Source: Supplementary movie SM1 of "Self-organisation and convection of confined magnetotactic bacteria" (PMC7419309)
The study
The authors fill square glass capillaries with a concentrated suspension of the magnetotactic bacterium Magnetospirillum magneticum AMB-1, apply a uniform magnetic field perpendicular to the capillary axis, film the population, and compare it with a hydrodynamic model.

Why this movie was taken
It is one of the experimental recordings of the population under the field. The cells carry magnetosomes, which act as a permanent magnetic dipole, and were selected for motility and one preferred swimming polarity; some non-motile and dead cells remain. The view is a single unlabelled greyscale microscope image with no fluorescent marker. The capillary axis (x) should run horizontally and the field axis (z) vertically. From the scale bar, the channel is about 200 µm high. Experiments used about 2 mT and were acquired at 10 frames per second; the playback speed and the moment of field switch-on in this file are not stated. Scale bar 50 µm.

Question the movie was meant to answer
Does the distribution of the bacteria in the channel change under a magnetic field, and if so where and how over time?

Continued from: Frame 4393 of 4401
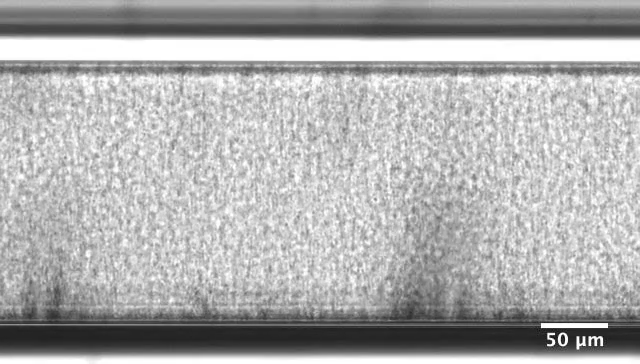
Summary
Each AMB-1 cell carries a magnetosome chain that the field turns like a compass needle, while its flagella drive it forward. The suspension starts evenly mixed. Between frames 17 and 25 (about 2 s at 10 frames per second) its grain is drawn out across the channel, probably as cells align. From about frame 33 the lower wall layer darkens as motile cells probably arrive, and the far half of the channel lightens, starting at the opposite wall. Tufts stand by frame 160 (16 s), and columns reach 60-80 µm by frame 577 (58 s). Height then stalls near 100 µm, about half the channel. A close pair fuses by frame 1131 (113 s). Two weak neighbours pool their wall cells and lift as one plume by frame 1441 (144 s). The central plume then captures it, together with wall cells split from the merged plume, by frame 3205 (320 s). By frame 4393 (about 7.3 min) one broad central plume and a weak end plume remain. Single cells were never resolved, but the drift of suspended cells shows the flow: in along the wall at 1-2 µm/s, up through a plume, outward in the far half and down again.

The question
Yes, the distribution changes, mainly at one wall. Frame 1 is nearly even. The lower wall layer thickens from about frame 33, tufts form by frame 160, and frame 577 shows plumes rising into the channel. Meanwhile the far half becomes some 4-8% lighter and stays so, as a broad gradient. Frames 1441, 2575 and 4393 show fewer, shifting columns. The movie answers where and when clearly, but cause only partly: switch-on is not marked, no field-off or reversed-field control is shown, and alignment is inferred from texture. Brightness is only a rough guide to cell number, so how many cells migrated remains unknown.

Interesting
1. Plumes capture neighbours through their own circulation. A captured tuft speeds up from about 0.6 to 1.3 µm/s near the central plume, and a later one reaches 1.8 µm/s, matching the inflow there. I am confident of the inflow, less that it explains every approach: wall groups far from any strong plume also creep one way at about 0.6 µm/s with little flow. A slight field tilt could do this; tilting the field on purpose would test it.

2. Plumes stall near mid-channel, while weaker flow continues beyond and turns outward. Swimming toward the wall may balance outflow there. Confidence is moderate, because faint tops are hard to measure. Changing channel height and field strength would test it.

3. The pattern coarsens late, leaving long stretches of wall bare. Inflow runs toward the plumes at both ends of the bare stretch, so stray cells may be swept out before they cluster. Falling oxygen could slow swimming, but the central plume's inflow persists at 1.2-1.6 µm/s, so this is not needed. Confidence in the cause is moderate. Tracking labelled cells along a longer capillary would test it.

